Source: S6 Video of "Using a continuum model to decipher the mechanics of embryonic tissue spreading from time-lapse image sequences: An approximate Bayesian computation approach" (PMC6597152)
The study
The authors cut animal cap ectoderm from Xenopus laevis embryos at about stage 10, culture it on fibronectin, film it from above, and fit a 2D continuum mechanical model to the tissue edge and internal deformation.

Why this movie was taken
It tests model parameters taken from one explant on another. The tissue is Test Explant D (initial area 2.23 mm²); the simulation uses parameters fitted to the much smaller Explant #1 (0.14 mm²). Left: brightfield stereoscope view of the pigmented epithelial surface, no fluorescent marker; pale yellow dots, experimental edge; dark red line, simulated edge. Right: colour map (0 to about 1.8) of the absolute difference between experimental and simulated density ratios, each comparing a time point with 25 min later. Error values for edge (D) and density ratios (P) are printed below. Images every 5 min, 0 to 570 min. Scale bar 500 µm.

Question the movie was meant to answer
How do the experimental and simulated edges change over time, how closely do they agree, and where do the density ratios differ?

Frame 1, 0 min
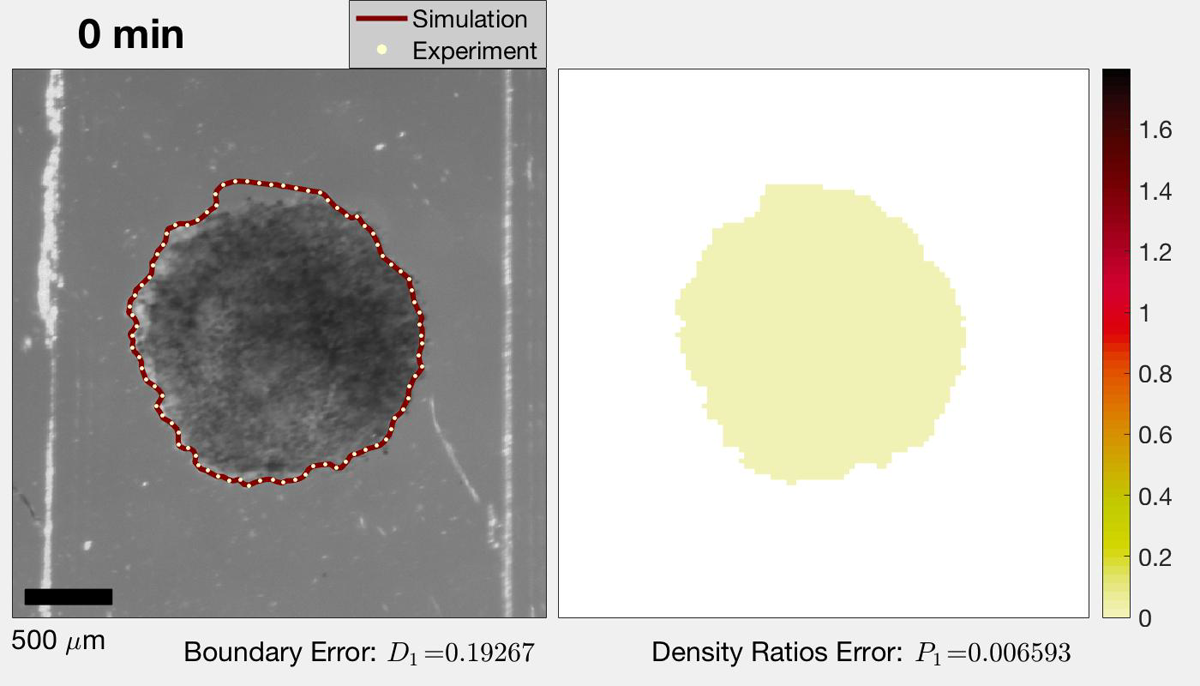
The explant is a sheet of blastocoel-roof ectoderm: a pigmented superficial epithelium, joined by tight junctions, over deep mesenchyme-like cells. In the embryo these layers thin and spread by epiboly. On fibronectin, deep cells are known to bind through integrins, and cells at the free margin extend lamellipodia that pull outward, while tissue stiffness and cell-substrate adhesion resist. The model reduces this balance to a few continuum parameters. Using values fitted to an explant about sixteen times smaller asks whether the mechanics carry over with size.

At time zero the cap is a compact, nearly round disc about 1.7 mm across, its apical pigment making most of the surface dark and mottled. The margin is uneven, with paler strips along one flank that are probably deep cells or thin tissue not covered by pigmented epithelium. The outline also encloses a pale lobe beyond the pigment, perhaps very thin tissue, though its cells cannot be resolved.

The simulated and experimental edges coincide because the simulation starts from the real shape, so this is not yet a test. The density-ratio difference is uniformly near zero (P = 0.0066), showing no regional mismatch; this alone cannot say whether the tissue is deforming.

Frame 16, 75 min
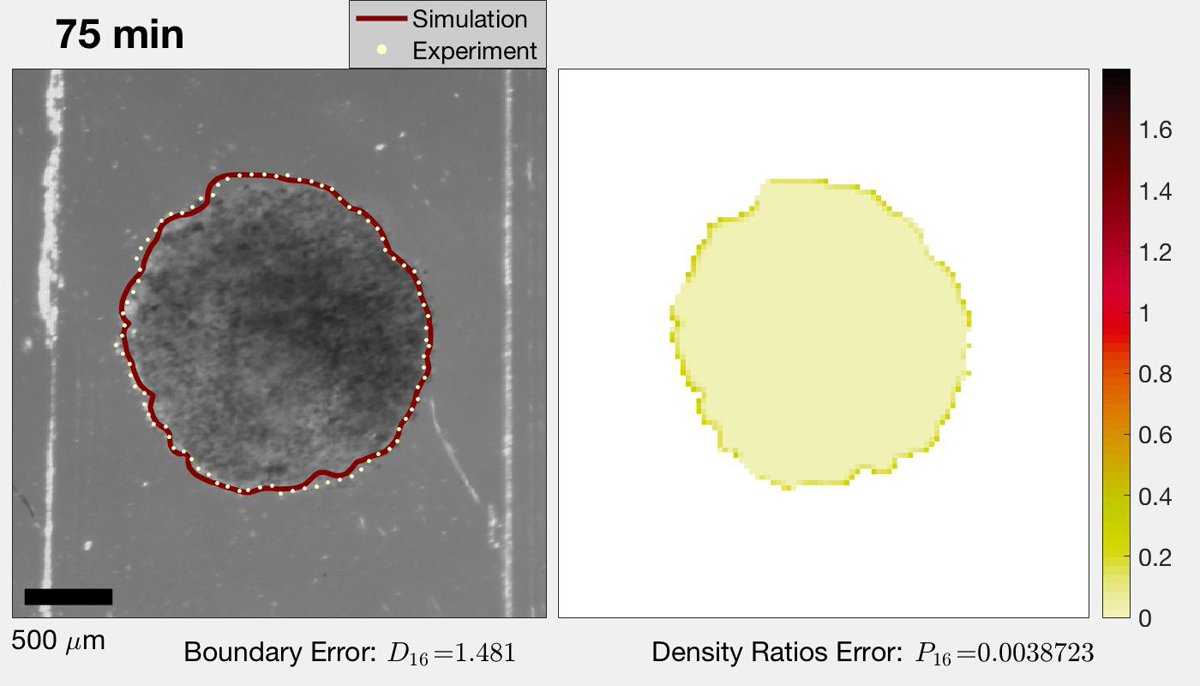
The explant has attached well enough to start spreading, but slowly: its diameter grows from about 1.7 to 1.8 mm, an edge advance of well under 1 µm/min. Marginal cells are probably crawling on fibronectin, but the whole sheet takes part: pigment marks inside it move apart, expanding the interior by about 12%, so stretch is probably shared through cell junctions. Pigmented epithelium has moved closer to the outline at the pale lobe, so that margin is being filled in by the spreading sheet.

The simulated edge at first runs ahead around most of the perimeter, by about 15-20 µm at 20 min. The model spreads at once and then slows, whereas real cells perhaps need time to build adhesions and protrusions. By 75 min, the tissue has overtaken the model along parts of the pale flank and in the notches. The real margin is filling its concavities, probably through cohesion and tension between neighbouring cells, whereas the simulation keeps them.

Edge error rises to 1.48, most of it in the first 15 min, while density-ratio mismatch stays near zero inside and forms only a thin rim. Tissue and model have both grown by about 11-12%, so their interiors do agree so far.

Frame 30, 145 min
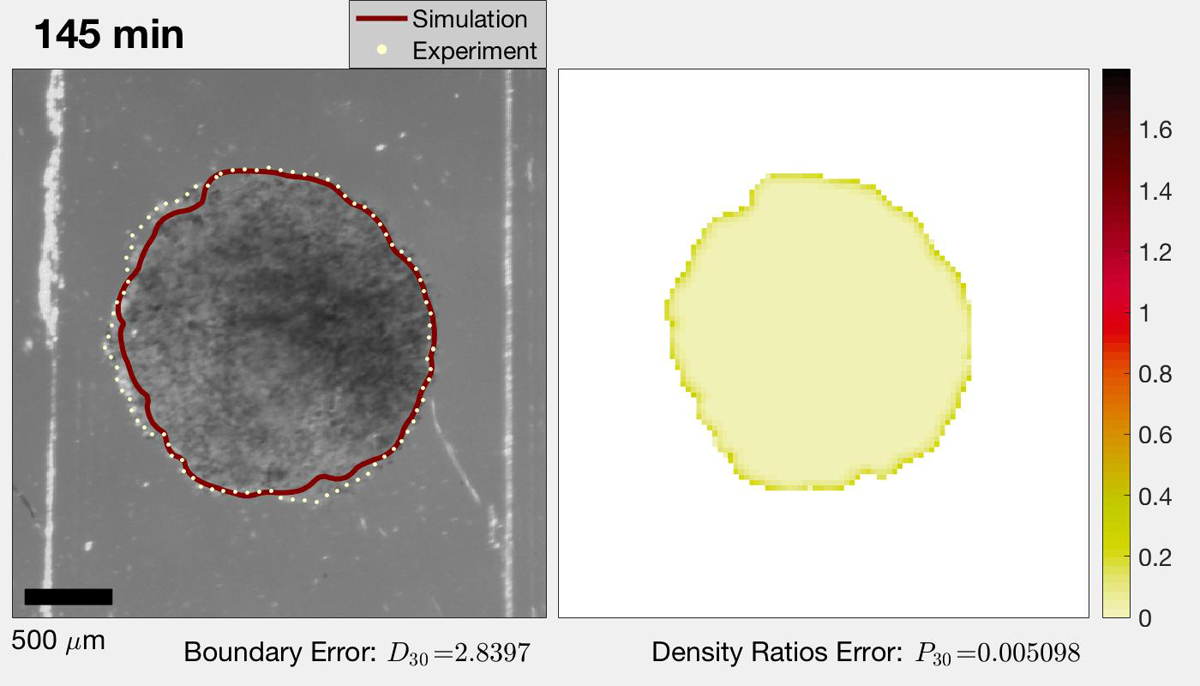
The explant keeps spreading slowly but no longer evenly. Its diameter grows from about 1.8 to 1.9 mm, and most of the extra advance beyond the model is along the pale flank, where thin tissue leads the pigmented epithelium. These are probably deep cells with direct access to fibronectin, crawling out before the epithelium follows, though no protrusions can be resolved. The sheet behind them also stretches: pigment marks in the half next to the pale flank spread apart at about 4-6% in area per 25 min, against about 2% in the opposite half. Either that margin pulls harder, or that half is thinner or less stiff.

The tissue has filled the notch beside the original lobe and the one on the lower margin, giving a rounder outline. The simulation still carries the starting irregularities and lags by up to about 100 µm at the first notch, while the opposite flank matches closely. Edge error pauses near 2.1 from 100 to 110 min, then climbs to 2.84.

Interior density mismatch stays below the first colour step. The map seems to cover only tissue inside both outlines, so the leading fringe probably goes unscored.

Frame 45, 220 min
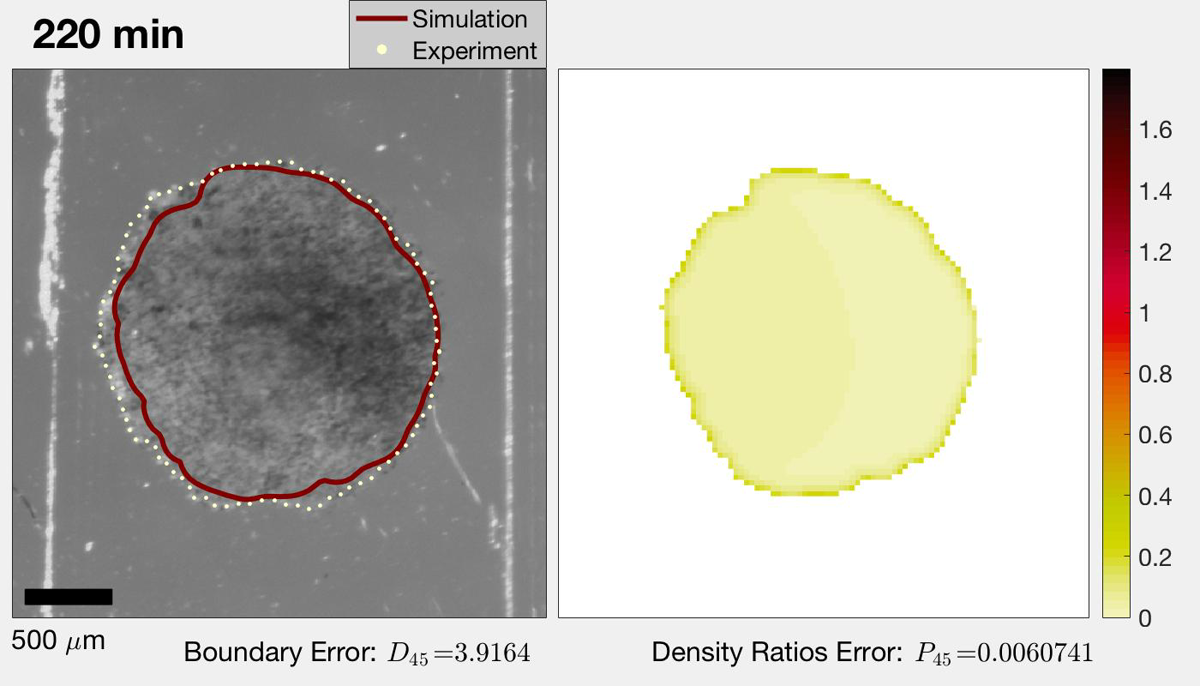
The explant keeps spreading, and its free margin now outpaces the model around more of the perimeter. Its diameter grows from about 1.9 to nearly 2.0 mm, an edge advance of roughly 0.6 µm/min, while the simulated edge moves at about half that rate. The pale flank still leads, and the lower margin is now clearly ahead too; the opposite flank stays close to the model. Marginal cells here are probably generating more net traction, or meeting less resistance, than the small explant's parameters allow. Edge error climbs in steps from 2.84 to 3.92.

The first interior mismatch begins near the pale flank around 160 min and spreads over about half the sheet. Its smooth border is probably one colour step in a gradual field, not a tissue boundary, and P rises only to 0.0061. The pigment supplies the sign that an absolute difference hides: the real sheet expands faster than the model, by about 3.5-4% in area per 25 min near the pale flank and 2.5-3% on the other side, against roughly 1.7% simulated. The side with the fastest margin is therefore stretching most, as if edge traction were transmitted inward through cell junctions.

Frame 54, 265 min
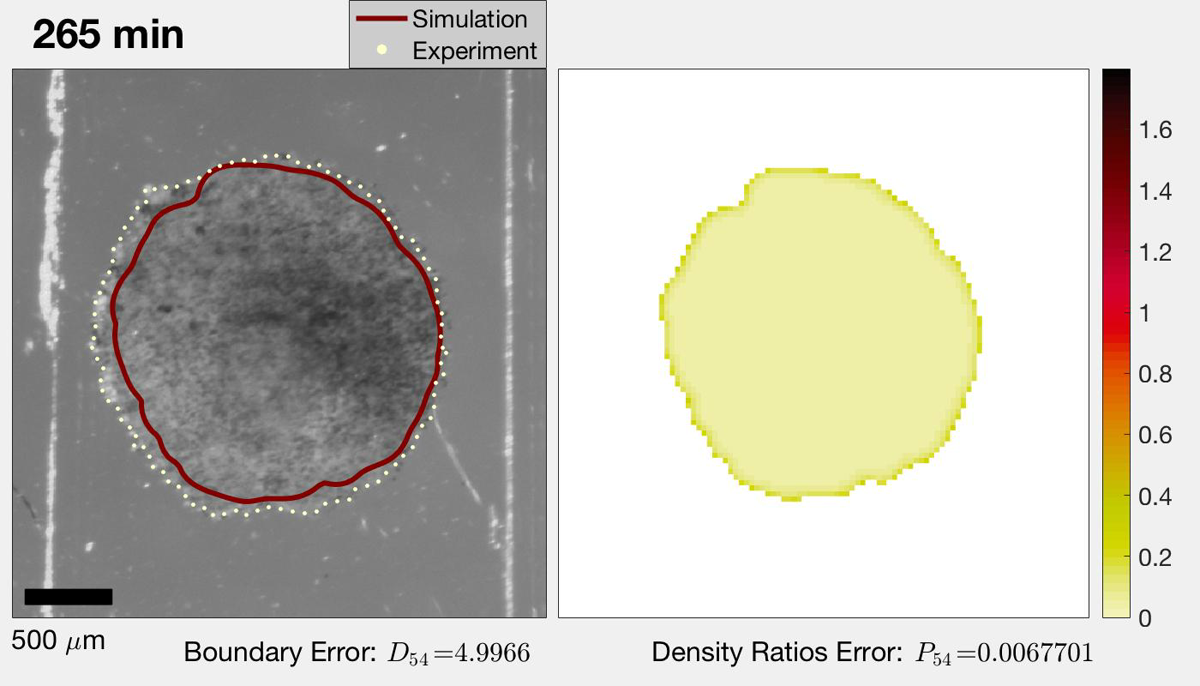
The explant now spreads more evenly, with advance no longer concentrated at the pale flank. Its diameter grows from just under 2.0 to slightly over 2.0 mm, about 0.6-0.7 µm/min per edge, while the simulated edge moves at less than half that rate. The upper and lower margins gain roughly 35 µm each, the pale flank only about 20 µm; even the flank that had matched the model begins to lead it. Marginal cells around the perimeter are probably now well attached and pulling, so the small explant's parameters supply too little net spreading overall. Edge error reaches 5.0, then levels off in the last 5 min.

The pigment mosaic keeps its arrangement without visible tears, as expected of a sheet held together by junctions. Its marks now move apart at similar rates in both halves, about 3-3.5% in area per 25 min, and the opposite half is beginning to stretch faster than the pale side. The model gives only about 1.5%. The faint density mismatch, which reaches the whole interior by 250 min, fits this: the entire sheet, not just its fastest margin, is expanding faster than predicted, although P is only 0.0068, close to its starting value.

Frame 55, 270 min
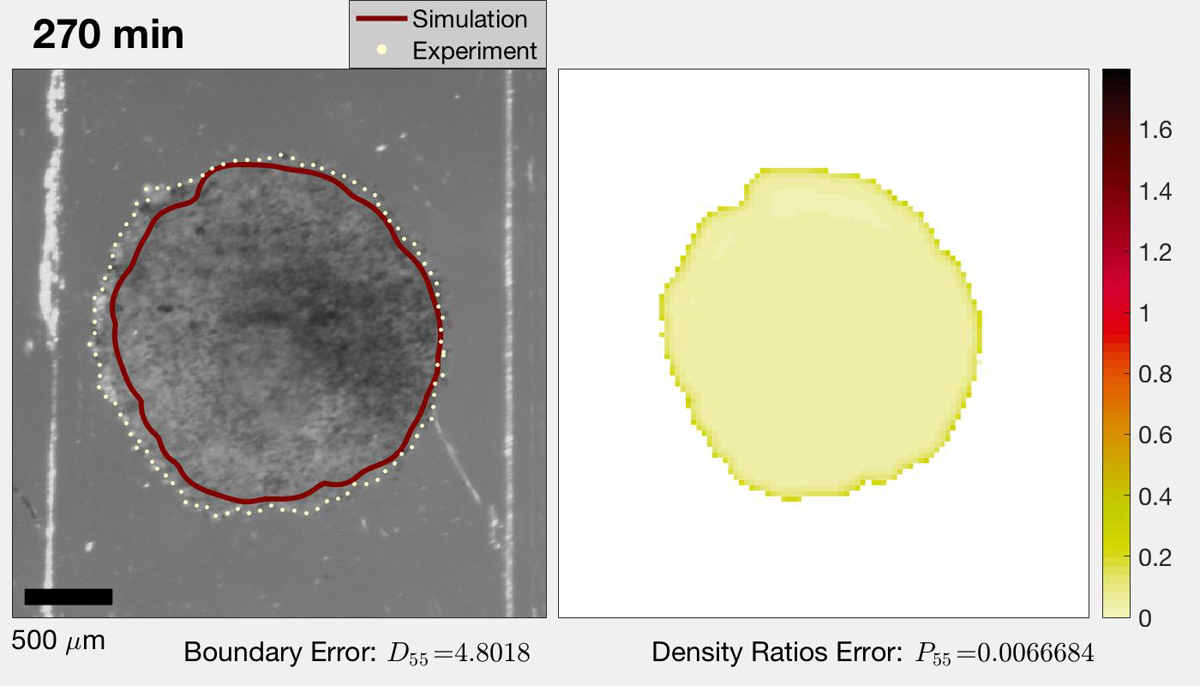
The explant shows no resolvable spreading in these 5 min. At its recent rate, marginal cells would advance only about 3 µm, less than one pixel, and the outline shifts slightly outward in some places and inward in others. The small fall in edge error, from 5.00 to 4.80, therefore probably reflects uncertainty in tracing the thin, low-contrast margin; a brief pause or local retraction of protrusions is possible but cannot be distinguished. The tissue still leads the simulation along the pale flank and the lower margin, so the small explant's parameters still underpredict net spreading.

Inside the sheet, the pigment pattern keeps its arrangement. The density mismatch eases by about one faint colour step in a patch just inside the upper margin, and P slips from 0.0068 to 0.0067. Predicted and real deformation there probably agree slightly better, but a change this small does not establish a regional difference in tissue mechanics.

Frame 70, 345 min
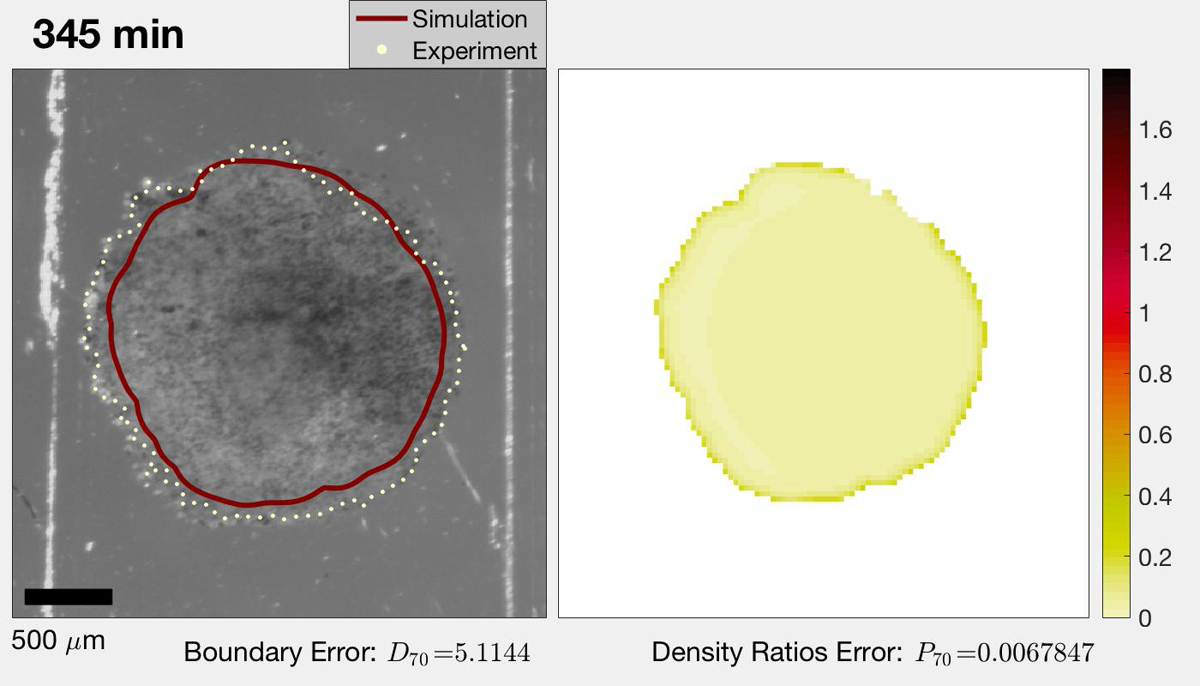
The explant keeps spreading faster than the model allows, its diameter growing from about 2.0 to 2.1 mm, but the lead in stretching has switched sides. Pigment marks in the half away from the pale flank now spread apart at 5-6% in area per 25 min, against about 3% beside the pale flank and 1.5% in the model. That margin may have attached later and only now be pulling fully, or its thicker tissue may be yielding. The pale flank still advances, by roughly 50 µm (0.6-0.7 µm/min), with a ragged, speckled fringe that is probably marginal deep cells crawling out loosely ahead of the epithelium.

The opposite flank's traced edge jumps about 100 µm outward between 295 and 305 min, but the visible fringe there advances smoothly at about 1 µm/min, so the jump is retracing. The upper shoulder's trace falls behind the simulation although speckled tissue remains visible beyond it. Edge error's leaps to 6.41 and 6.52 and its later fall to 5.11 therefore do not show changing mechanics.

Pigment keeps its arrangement, suggesting continued cohesion. When a low-mismatch patch appears it usually lies near the pale flank, where the sheet now stretches least, and P stays near 0.007. The map is missing at the shoulder, consistent with scoring only where the two outlines overlap.

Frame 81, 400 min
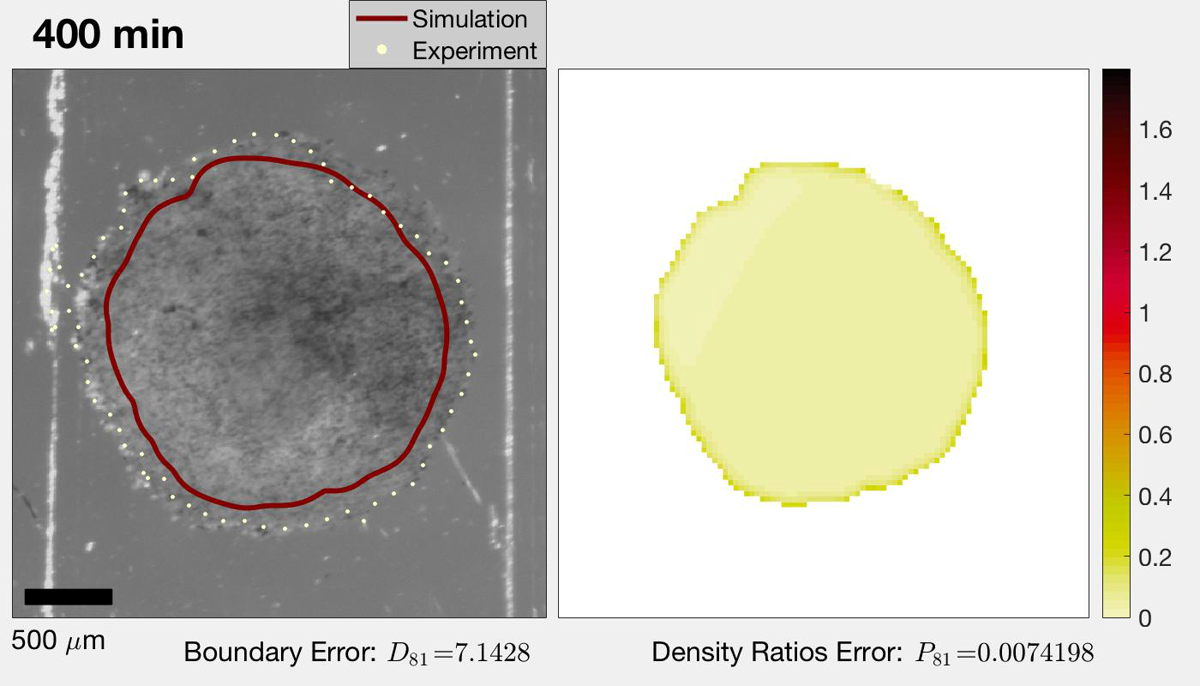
The explant is spreading a little faster, and on all sides. Its diameter grows from about 2.1 to 2.2 mm, or roughly 0.7-1.2 µm/min per edge, while the simulated edge moves only about 0.3 µm/min. The flank opposite the pale one and the upper and lower margins now gain about as much as the pale flank's visible fringe. Marginal cells around the perimeter are therefore probably pulling effectively, with the small explant's parameters giving too little net traction or too much resistance.

The upper shoulder's traced edge catches up with the simulation and closes the gap in the map, but speckled tissue lies beyond the trace there and, more narrowly, around much of the perimeter, so real advance is underestimated. Beside the pale flank the trace takes in the bright scratch on the dish from 385 min, before the tissue reaches it, which adds to the final edge error of 7.14. Error had already climbed from 5.1 to 6.4 before that.

The pigment pattern stays continuous, as expected if junctions hold, while its marks spread apart at about 4.5% in area per 25 min, three times the simulated rate. P still rises only to 0.0074 and the low-mismatch patch beside the pale flank disappears and returns, so a small score per 25 min conceals a steady shortfall in stretching.

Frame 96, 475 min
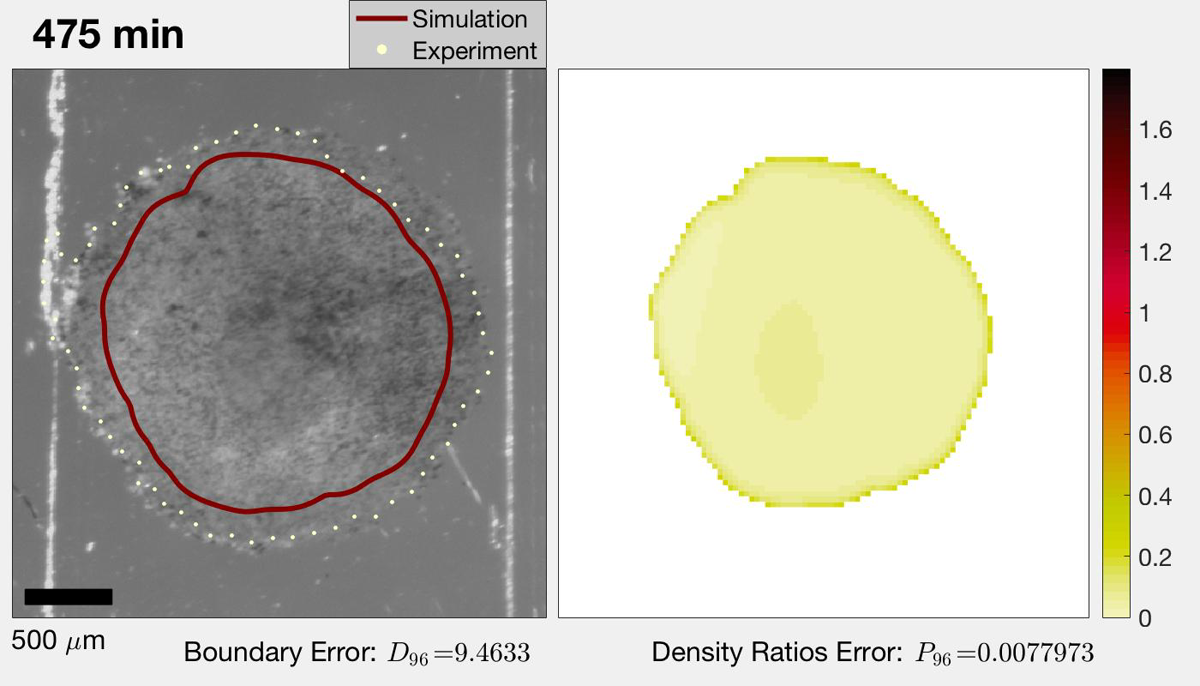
The explant keeps spreading on all sides. Its diameter grows from about 2.2 to 2.3-2.4 mm: the traced edge advances about 1.2 µm/min on the flank opposite the pale one, 1.0 at the lower margin and 0.7 at the upper, while the simulated edge stays near 0.3. Pigment marks keep moving apart at 4-4.5% in area per 25 min, no faster than before, so part of the margin's speed comes from there being a larger sheet to stretch. Marginal cells probably sustain traction, or meet less resistance as the sheet thins, neither of which the small explant's parameters reproduce. Stretching is still strongest in the half away from the pale flank.

Edge error climbs to 9.46, inflated by points still caught on the scratch, though speckled tissue beyond much of the remaining trace means advance elsewhere is underestimated.

Pigment shows no tears, consistent with cohesive stretching. At 460 min and again from about 470 min, an oval of slightly higher density mismatch appears inside the sheet, a little toward the pale flank. The same oval appears when this explant is compared with a simulation using other parameters (S5 Video), so it comes from the measured tissue deformation, though it is one faint colour step and its cellular cause is not shown. P levels off near 0.0078, and a widening outer ring of real tissue goes unscored.

